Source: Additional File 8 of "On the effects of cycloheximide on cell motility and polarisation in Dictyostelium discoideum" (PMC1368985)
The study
The authors treat Dictyostelium amoebae with cycloheximide, a protein synthesis inhibitor, and test endocytosis, capping, movement, actin and signalling markers.

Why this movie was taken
It belongs to a set filming fluorescent markers with and without the drug. An aggregation-competent Ax2 amoeba expressing PI3K2-CFP (phosphoinositide 3-kinase tagged with cyan fluorescent protein) was kept in 2 mM cycloheximide for 1 hour, then challenged, still in the drug, with a micropipette containing 1 µM cAMP, a chemoattractant. The micropipette comes in from the right. Single panel: a confocal section merged with DIC; marker fluorescence is green, and the DIC image, described as grey, looks blue in this file. 60× objective; one frame every 2 s; the printed clock runs from 0 to 3 min 20 s. Scale bar 9 µm.

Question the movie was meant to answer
How are the PI3K marker and the shape and position of a cycloheximide-treated cell arranged over time relative to the cAMP micropipette?

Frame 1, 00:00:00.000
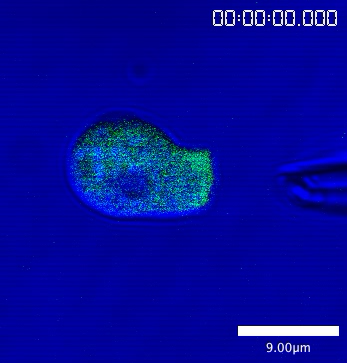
This aggregation-competent Dictyostelium amoeba already has a front facing the cAMP source after an hour in cycloheximide. A broad, blunt protrusion extends toward the micropipette, whose tip is about 6 µm away, and PI3K2-CFP is brightest in a band along its leading edge. The rest of the marker is spread through the cytoplasm, as expected for a kinase with a large soluble pool. An unlabelled area in the cell body is probably the nucleus or a vacuole. The opposite end is rounded, with no comparable enrichment.

In untreated cells, cAMP binds the receptor cAR1 and activates a heterotrimeric G protein and Ras. PI3K moves from the cytosol to the up-gradient cortex and makes PIP3, while PTEN removes it at the sides and rear. PIP3 helps promote actin assembly at the front, and myosin II contracts the rear.

With new protein synthesis blocked, the experiment asks whether existing proteins can still localise PI3K and turn that into shape change and movement. This frame suggests that polarisation, at least, survives. One frame cannot show whether the front formed in response to the pipette or was there before, nor whether the cell is advancing. Some of the brightness could also reflect more cytoplasm in the optical section there.

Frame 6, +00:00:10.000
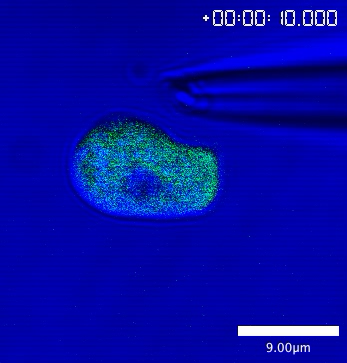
The amoeba is still pushing its existing front forward, so the actin machinery there works after an hour in cycloheximide. The leading edge advances about half a micrometre in 10 s, and the unlabelled region in the cell body shifts the same way. The rear moves less, so this is mostly front extension so far, probably driven by actin polymerisation.

The operator has meanwhile changed the test: between about 6 and 10 s the micropipette moves from ahead of the front to beside the concave flank, a few micrometres away. cAMP should diffuse that distance in well under a second, so the flank probably now faces the highest concentration. The cell has not yet responded there with a protrusion or a PI3K2-CFP band. The marker stays enriched at the old front, though its band looks less concentrated than at the start, a softening that seems to begin before the pipette moves. Membrane recruitment of PI3K typically takes several seconds after cAMP stimulation, so the quiet flank does not yet indicate a defect.

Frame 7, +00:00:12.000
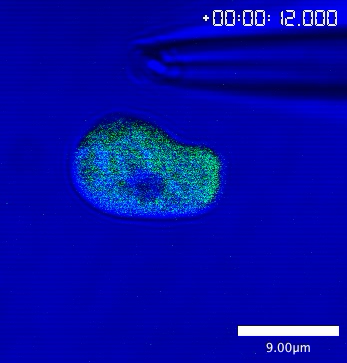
The amoeba keeps its original polarity while the cAMP source moves again. The micropipette is now about 5-6 µm from the cell, beside the rounded shoulder of its rear half, and no longer next to the concave flank. The steepest signal has probably shifted toward membrane that had been side or rear, although the front still lies within diffusion range.

Neither the shoulder nor the flank has produced a protrusion or a PI3K2-CFP band. Along the old leading edge the marker is still somewhat enriched, at about the same level as 2 s ago. Relative to the cytoplasm, however, it is about a fifth lower than at the start, so the earlier softening was a real loss of PI3K from the front, not a flicker, and has paused for now. The overall fluorescence is rising at this moment, which can make the band look stronger than it is. The front edges forward by perhaps 0.2 µm, near the limit of what one frame interval can resolve.

Two seconds is too short to expect a reorientation. In other work, strongly polarised Dictyostelium often keep an established front and steer it, because their sides and rear are less responsive. Persistence here could reflect that or simply response delay.

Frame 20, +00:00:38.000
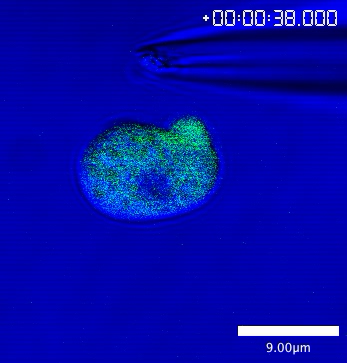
The amoeba drops its old front and builds a new pseudopod on the side facing the cAMP source, so an hour in cycloheximide has not stopped it repolarising with the proteins it already has. The old leading edge loses its PI3K2-CFP band by about 20 s and stalls. By 24 s the marker is brighter along the adjoining up-gradient corner, where a small bump appears at 30 s and grows about 2 µm by 38 s. That steady growth suggests actin polymerisation; a bleb would usually expand within a second or so.

The pseudopod arises beside the old front, although the rear shoulder is closer to the pipette. This favours steering from a more responsive anterior, so the earlier persistence was at least partly delay. A spontaneous side pseudopod remains possible. PI3K2-CFP is enriched through the whole lobe and at its base, so some signal may be cytoplasmic. The rear draws in roughly half a micrometre, but the cell body has barely moved.

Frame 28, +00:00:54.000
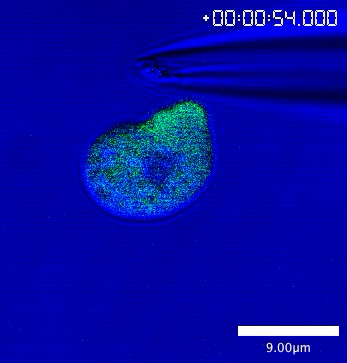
The amoeba turns its side pseudopod into a broad new front, so its polarity axis is rotating toward the cAMP source despite the blocked protein synthesis. The pseudopod tip grows about 1 µm by 46 s, then slows. Growth shifts to the pipette-facing side, where a second bump appears by 48 s and fills the notch beside the cell body by 54 s.

PI3K2-CFP brightens along this filling edge as well as at the tip, while the opposite side of the lobe stays duller. This bias toward the source makes a purely spontaneous pseudopod less likely. Probably PI3K is recruited there and local actin assembly broadens the front, though marker-rich cytoplasm may contribute.

The old front now draws in by about half a micrometre and the unlabelled region shifts toward the lobe, so the cell's contents are starting to follow. The far edge barely moves. The pipette comes slightly closer only at the end, too late to explain this growth.

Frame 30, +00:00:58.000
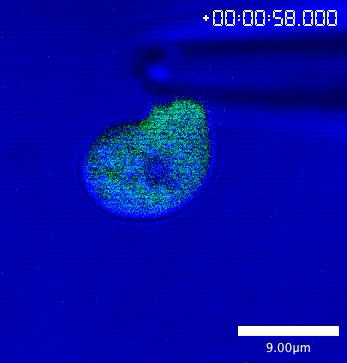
The amoeba keeps extending the side of its new front that faces the cAMP source, so steering continues under cycloheximide. The pipette-facing shoulder of the lobe pushes out by about 0.3 µm in each of the two frame intervals, roughly 0.5 µm in all, while the original pseudopod tip gains only about 0.1-0.2 µm. The front is now broad and squared, with a sharp notch where it meets the cell body. This slow, even growth fits local actin assembly better than a bleb.

PI3K2-CFP fills the new shoulder and remains enriched along the lobe, but its excess over the cytoplasm falls by nearly a fifth during these 4 s. The marker therefore shows where the active front is, without a fresh burst of recruitment before this bump. The decline is already visible at 56 s, with the pipette still in place, so it could be adaptation or marker spreading through an enlarged lobe. The rear outline barely moves.

The micropipette goes out of focus at 58 s while the cell stays sharp, so its height has probably changed. The bump was already present, so this move did not trigger it, but the cAMP level at the front may now differ.

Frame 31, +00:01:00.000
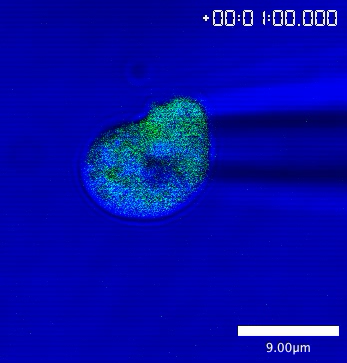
The amoeba keeps the front it has just built, although the operator has moved the cAMP source again within the last 2 s. The micropipette no longer lies ahead of the lobe. Its out-of-focus shaft now reaches the edge of the cell opposite the notch, and the tip is hidden. A new paired bright and dark patch beside the unlabelled region resembles the tip seen just before, so the opening probably sits above the cell body. The apparent change in that region is therefore not good evidence that organelles moved.

The lobe advances by at most about 0.2 µm, its notch persists, and the rear is unchanged. PI3K2-CFP still fills the lobe, with no new band along the edge beside the shaft. Two seconds is too short to judge the response. A source overhead could flatten the gradient across the cell. In other work, uniform cAMP transiently recruits PI3K around the whole cortex, but nothing like that is visible yet.

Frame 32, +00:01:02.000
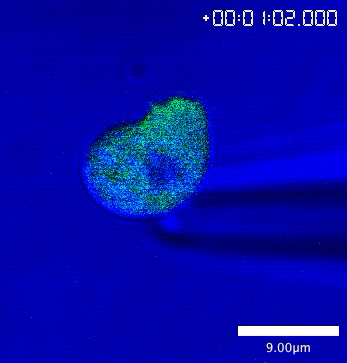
The amoeba keeps its new front although the cAMP source now lies on the opposite side of the cell. The micropipette has moved about 6 µm in 2 s, and its blurred tip sits just outside the rounded cell body, about 1 µm from the edge farthest from the lobe. This should reverse the gradient along the cell's axis, a stronger test of its polarity than the earlier sideways shifts, although the height difference makes the true distance uncertain.

The paired patch over the cell body vanished with the move, which supports the reading that it was the pipette tip and not an organelle.

The lobe, its notch and the rounded end hold their outlines within about 0.2 µm. PI3K2-CFP looks slightly brighter at the lobe tip, and a faint patch lies in the cytoplasm near the pipette, but both are close to frame-to-frame noise and neither forms a cortical band. The earlier turn took over 10 s, so this stillness is probably response delay, perhaps reinforced by a less responsive rear.

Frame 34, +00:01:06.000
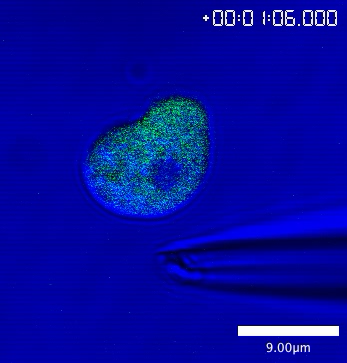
The amoeba keeps the shape of its front while the PI3K2-CFP in it slowly drains away. The lobe, including the shoulder built at 56-58 s, holds its outline to within about 0.2-0.3 µm, so nothing is clearly being withdrawn yet. Relative to the cytoplasm, the marker in the lobe is slightly lower than at 62 s. The whole cell also looks dimmer at 66 s, but the background dims with it, so that step is illumination and not a sudden loss of PI3K. The gradual decline began before the source changed sides, so it cannot be taken as the first sign that the cell has sensed the reversed gradient; adaptation, dilution in the enlarged lobe or a front running down by itself would fit as well.

The micropipette returns to focus by 66 s, about 3-4 µm beyond the rounded cell body, so the source now clearly lies on the side away from the lobe. The membrane facing it has neither a protrusion nor a marker band. The faint patch seen there at 62 s has gone, so it was not early recruitment. The unlabelled region looks rounder and clearer, probably because the blurred pipette no longer overlaps the cell.

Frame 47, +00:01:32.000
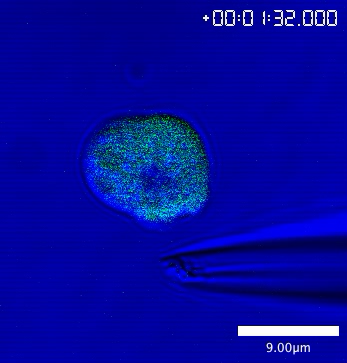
The amoeba reverses its polarity: it makes a new PI3K-rich front on the side facing the micropipette and withdraws the old lobe, with protein synthesis still blocked. The lobe loses its remaining PI3K2-CFP enrichment by about 70 s, yet hardly changes shape until about 74 s. At 76 s, about 14 s after the source changed sides, a crescent of PI3K2-CFP lines the pipette-facing flank, the clearest cortical recruitment so far. It forms in membrane that had no front, so this part of the cell was slow but not unresponsive.

The flank begins to push out in the same frame, so recruitment and protrusion cannot be put in order here. In other work the localisation of PI3K2 to pseudopods depends on F-actin (PMC6432713), so actin may help hold the kinase there as well as respond to its product.

The crescent starts to one side of the point nearest the tip and moves toward it by 84-92 s, where a small bulge forms. Its contrast with the cytoplasm holds steady; the darker look at 88-92 s is a dimming of the whole image.

The flank advances about 1.5 µm, mostly by 80 s, while the lobe draws in by about 2 µm and the notch disappears, probably as actin support falls and myosin II contracts it. The cell has reshaped more than it has travelled.

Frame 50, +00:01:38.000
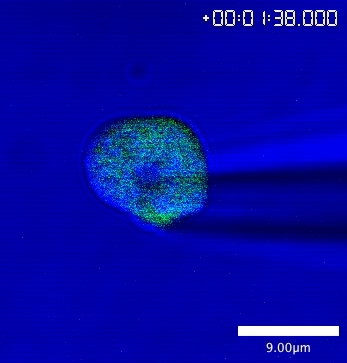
The amoeba keeps pushing out the small bulge it made toward the last cAMP position, so its newest front is still active under cycloheximide. The bulge gains roughly 0.4 µm over 6 s and narrows to a blunter point, while the opposite edge, where the old lobe was, draws in by only about 0.2 µm. The cell is probably still converting its new polarity into actin-driven protrusion, but it has hardly travelled.

PI3K2-CFP stays enriched in the bulge. Its apparent sharpening at 98 s, and a faint band at the neighbouring edge, coincide with dark margins of the pipette shaft in the DIC overlay, so neither is safe evidence of fresh recruitment.

The operator lifts the micropipette out of focus at 96 s and by 98 s has moved it across the cell, its tip now probably above the cell body. The bulge was already growing before this. The gradient direction is uncertain again, and 2 s is too short to judge a response.

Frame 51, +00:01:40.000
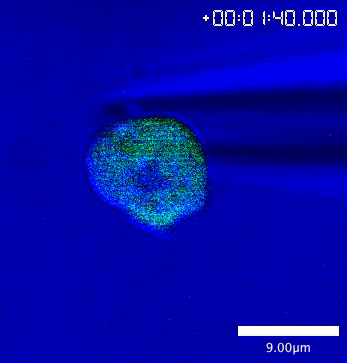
The amoeba still pushes the small front it has just built, although the cAMP source now lies on the opposite side again. The micropipette has swung about 7 µm in 2 s. Its blurred tip sits roughly 1-2 µm outside the cell, near the edge from which the old lobe was withdrawn, so the gradient has probably reversed a second time, with the height difference leaving the true distance uncertain.

The bulge gains another 0.2-0.3 µm, much the pace it had before, so its actin machinery has not yet felt the change. The rest of the outline hardly moves, and PI3K2-CFP stays enriched in the bulge at an unchanged level. The marker seems stronger across the half beneath the shaft, but this follows the darker DIC background there and is not recruitment. The faint band at the neighbouring edge at 98 s has likewise shifted with the shaft margin.

The last reversal took about 14 s to produce a PI3K crescent, so no response is expected yet. The test now is whether recently retracted membrane can become a front again.

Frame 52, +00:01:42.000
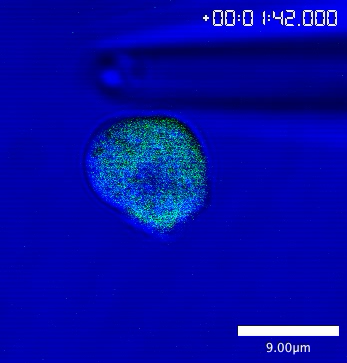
The amoeba still extends the small front it made toward the previous cAMP position, with no sign yet that it is turning toward the source on the opposite side. The micropipette has backed off by about 3 µm and its tip, still out of focus, now lies roughly 4 µm beyond the edge where the old lobe was withdrawn. The gradient direction is therefore probably unchanged, but the cell may now sense a lower concentration and a shallower slope.

The bulge advances by another 0.2 µm or so, and PI3K2-CFP remains as enriched in it as before, so the old front is running on. The stronger marker patches in the half beneath the shaft fade now that the shaft has cleared the cell, which confirms that they came from the DIC overlay. The edge facing the pipette has no marker excess over the cytoplasm; the thin rim seen there lies in the cell's own dark DIC edge. Only about 2-4 s have passed since the source changed sides, well short of the earlier delay of about 14 s.

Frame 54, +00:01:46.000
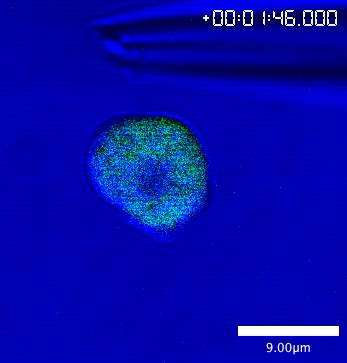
The amoeba still keeps the front it made toward the earlier cAMP position and has not begun to turn. Its outline holds within about 0.2 µm, the small bulge neither grows nor retracts, and PI3K2-CFP remains enriched there. The marker looks slightly less concentrated at the bulge tip by 106 s, but that is close to frame-to-frame noise. The edge facing the pipette has no protrusion, and its thin marker-rich rim is unchanged, still within the dark DIC margin.

The micropipette backs away again by 104 s and returns to focus by 106 s, so its tip now clearly lies about 6 µm beyond the membrane from which the old lobe withdrew. The gradient is therefore still reversed, but probably weaker and shallower across the cell than in the previous reversal, when the tip stood about 3 µm away. Only 6-8 s have passed since the source changed sides, so the stalled bulge could reflect response delay, a weaker signal, or a pause in protrusion; it does not point to a cycloheximide defect.

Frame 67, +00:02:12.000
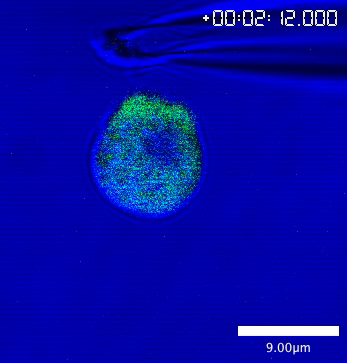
The amoeba reverses its polarity a second time, building a PI3K-rich front toward the micropipette from the side where the old lobe was withdrawn. Recently retracted membrane is therefore not locked as a rear, even with protein synthesis blocked. PI3K2-CFP begins to rise along this edge at 114 s and is a clear crescent by 116-118 s, about 14-16 s after the source changed sides, close to the first reversal. The pipette is steady and clear of the cell, so the overlay cannot explain it.

The edge starts to advance in the same frame as the marker rises, so this interval does not show which comes first. It moves out by about 0.8 µm to 120 s and about 1.3 µm more by 128 s, probably by actin assembly, then slows as a broad front with two lobes. Marker-rich cytoplasm may now thicken the signal.

The opposite bulge keeps its marker until about 112 s, blunts from 114 s and is absorbed by about 120 s. That end draws in by about 1.6 µm overall, probably through myosin II contraction. The unlabelled region is carried some 2 µm toward the source by 120 s, as early as the front itself. Front, contents and rear now shift together, so this is net movement, not just reshaping.

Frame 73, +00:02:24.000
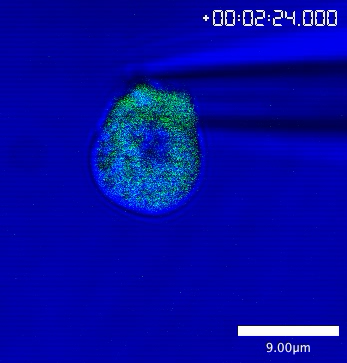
The amoeba resumes pushing its new front toward the micropipette, so the pause at the end of the last interval was brief. The front gains about 1 µm, mostly by 140 s, and the second lobe rises beside the first, leaving a broader, squarer edge with a small point. The rear draws in only about 0.3-0.4 µm, so protrusion, probably actin-driven, is again ahead of the cell body.

PI3K2-CFP strengthens as the second lobe grows: it shifts from the first lobe into the second and, relative to the cytoplasm, reaches its highest level of this front at about 138 s. The whole image is dim then, which hides the rise. The kinase is thus concentrated where the edge is currently advancing. After 140 s, as growth slows, the band softens into a more diffuse cap. Because the pipette leaves focus at 142 s, the cause could be a weaker stimulus or marker-rich cytoplasm filling the enlarged lobes.

The operator swings the pipette over the front by 144 s. The paler patch in one lobe and the stronger marker across the cell beneath the shaft follow its DIC shadow, so they are not evidence of PI3K relocation. The tip probably lies above the front, and 2 s is too short to judge a response.

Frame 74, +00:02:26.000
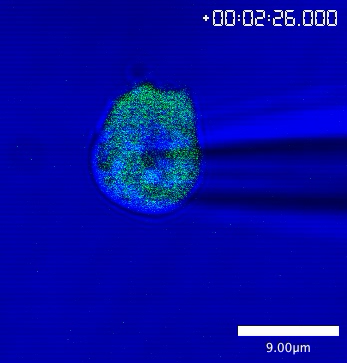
The amoeba keeps its broad, two-lobed front even though the cAMP source has moved back over its body. The micropipette has swung about 7 µm toward the rear in 2 s and is still out of focus. A paired pale and dark patch in the rear half resembles the earlier overlying tip, so the opening probably sits above the cell there. That could flatten the gradient or begin to reverse it a third time.

Both lobes and the rounded rear hold within about 0.2 µm, and PI3K2-CFP still caps the front. The paler patch in one lobe has gone now that the pipette has left it, which supports reading it as overlay. The stronger marker at the flank and near the rear likewise follows the shaft's dark margins and is not safe evidence of recruitment. The blurred, unlabelled spot just ahead of the front is not evidence of a new pseudopod.

Earlier reversals took about 14-16 s to produce a clear PI3K crescent, so this stillness is expected and does not suggest a drug defect.

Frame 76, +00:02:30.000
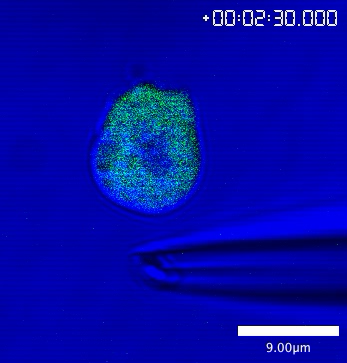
The amoeba keeps its two-lobed front although the cAMP source now lies behind it, which reverses the gradient along its axis for a third time. The micropipette clears the cell by 148 s, its blurred tip about 1 µm beyond the rounded rear. By 150 s it is nearly back in focus about 3-4 µm away, close to its distance in the first reversal, so the two tests should be roughly comparable.

The outline holds within about 0.2 µm, with neither lobe withdrawing and no protrusion at the rear. PI3K2-CFP still favours the front as a diffuse cap, and the rear cortex has no crescent. The paired patch and the stronger marker near the rear vanish once the pipette leaves, which confirms them as overlay, and the unlabelled region is clear again.

Only about 2-4 s have passed since the source moved behind the cell. Receptor and G-protein signalling may already be shifting, but this marker does not yet show it.

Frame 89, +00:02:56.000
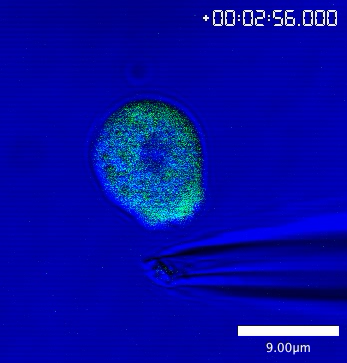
The amoeba reverses its polarity a third time, so one cell can repeatedly reassign front and rear after an hour in cycloheximide. Here the old front gives way first. Its PI3K2-CFP cap fades to the cytoplasmic level by about 154 s, one lobe is withdrawn by 158 s, and the two merge into a smooth edge. The pipette-facing membrane begins to bulge at 156-158 s, and PI3K2-CFP is clearly enriched there by 160-162 s, about 12 s after the source moved behind the cell. This is slightly sooner than the 14-16 s of the earlier reversals, perhaps because this membrane was a front about a minute ago. The pipette is steady and clear of the cell, so this is not overlay. The bulge is visible as early as the marker, so local protrusion does not wait for a marked rise in PI3K.

The crescent first faces the tip, then also thickens to one side of it by 170 s, perhaps because that cortex is more responsive. A broad front grows about 2 µm, probably by actin assembly, while the opposite edge draws in by about 1.6 µm, probably through myosin II contraction and lost actin support. The unlabelled region hardly shifts, so the cell's contents have barely followed yet.

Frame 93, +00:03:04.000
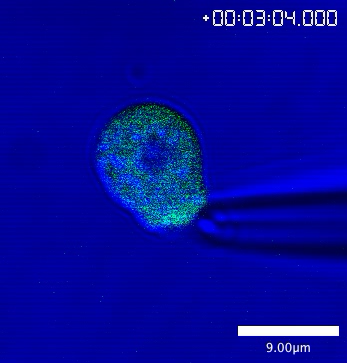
The amoeba consolidates the front from its third reversal, with protrusion slowing and the rear beginning to follow. The front edge gains only about 0.3 µm in 8 s, slightly more at one spot, while its corner at one side sharpens outward by about 0.3 µm. The opposite end draws in by roughly 0.3 µm, but the unlabelled region barely shifts, so there is little net travel. This again resembles a pause after fast growth, probably with actin assembly and myosin-driven retraction nearly balanced.

PI3K2-CFP gathers near the middle of the front, where its contrast with the cytoplasm is as strong as at any time in this front; the corner beside it is only slightly weaker than before. The front looks darker because the whole image dims by about 15% at 178-182 s. Recruitment is therefore sustained while the edge nearly stops, so PI3K at the cortex is not by itself enough to keep the edge moving fast.

The operator defocuses the pipette at 182 s and by 184 s brings its blurred tip beside that sharpened corner, within about 1 µm in projection. The corner was already visible by 180 s, so this move did not cause it. The source now shifts sideways along an existing front, a test of steering more than reversal.

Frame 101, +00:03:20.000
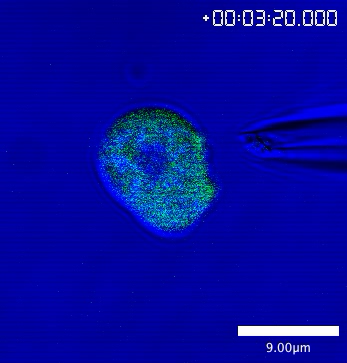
The amoeba turns its front once more toward the cAMP source, first by steering from an existing corner and then by recruiting PI3K to quiet flank. The micropipette stays beside the corner only briefly, reaches the flank by 186 s and is about 4 µm away by 188-190 s. The dense PI3K2-CFP patch at the old front starts to fall from 186-188 s and has largely dispersed by 192 s, without that edge retracting. A bump forms at the corner by 192 s and grows about 1 µm overall, probably through actin assembly.

By 196-198 s a second PI3K2-CFP patch lines the flank nearest the tip, with little protrusion and a shallow dip between the two sites. The pipette is clear of the cell, so neither is overlay. The flank patch comes about 10-12 s after the pipette reached it, close to the 12-16 s of the reversals, so membrane beside a front is not clearly faster. The bump comes sooner, but its corner was already sharpening. In other work most new pseudopods arise by splitting of existing ones (PMC3096608), which fits a bump at the corner. The rear draws in by about 0.5 µm.

In this cell, then, existing proteins suffice for repeated PI3K relocation and reshaping, but the movie has no untreated cell for comparing speed.

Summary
This amoeba reads a cAMP gradient and repeatedly reassigns its front after an hour in cycloheximide. In other work, cAMP receptors act through G proteins and Ras; active Ras draws PI3K2 to the membrane, and F-actin is needed to localise it to pseudopods (PMC6432713). PIP3 helps promote actin assembly there while myosin II contracts the rear. Only PI3K2-CFP and cell shape are visible here.

The cell starts with a marker-rich front facing the source. After the pipette moves to its side (6-12 s), the old front loses its band and a new pseudopod grows beside it (22-58 s). Three reversals follow, with PI3K2-CFP crescents appearing at 76, 114-116 and about 160 s, roughly 12-16 s after the source changed sides. New edges then advance about 1.5-2.4 µm as old fronts withdraw. A last sideways move produces a bump at an existing corner (192 s) and a marker patch on the flank (196-198 s). The cell body follows weakly: its centre ends only about 1.6 µm from its start.

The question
The movie answers this clearly for this one cell. PI3K2-CFP and protrusions reorganise toward each sustained pipette position, but with a lag, so the front briefly points to where the source was. The best evidence is the three crescents (76-92, 114-140 and 160-180 s), made with the pipette steady and clear of the cell. The whole image brightens and dims about every 22 s, so only marker contrast with the cytoplasm is safe to read. At 200 s the marker favours the flank and bump on the source side. Whether cycloheximide slows or weakens the response cannot be settled from one treated cell, and the drug's effectiveness is not shown.

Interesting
1. Delay seems spared more than output. In the paper's companion movie of an untreated PI3K cell, new marker-rich fronts appear about 6-14 s after the pipette moves, overlapping the 10-16 s here. But that cell is more irregular, gains about 14% of its area as new ground every 10 s against 5% here, and shows roughly 2.3-fold peak marker contrast against 1.4-fold. Confidence is low: one cell each, with different pipette distances and perhaps expression. Test: automated, equal-distance gradient switches in many cells, with and without the drug.

2. The first reversal crescent began to one side of the point nearest the tip and moved toward it; the third began facing the tip and then thickened to the same side. Local cortical memory or an uneven gradient around the pipette could explain this. Confidence is low. Test: add fluorescent dye to the pipette to map the gradient, and image a PTEN or myosin II marker.

3. In the first two reversals PI3K2-CFP and protrusion appeared within the same 2 s frame, and in the third the bulge was visible as early as the marker; only in the first turn did the marker clearly precede the bump (22-24 against 30 s). At 176-184 s the marker stayed strong while the edge nearly stopped. PI3K may thus mark and be held by active actin as much as drive it. Confidence is moderate for the timing, low for the cause. Test: faster imaging with an actin and a Ras marker, then repeat with latrunculin.

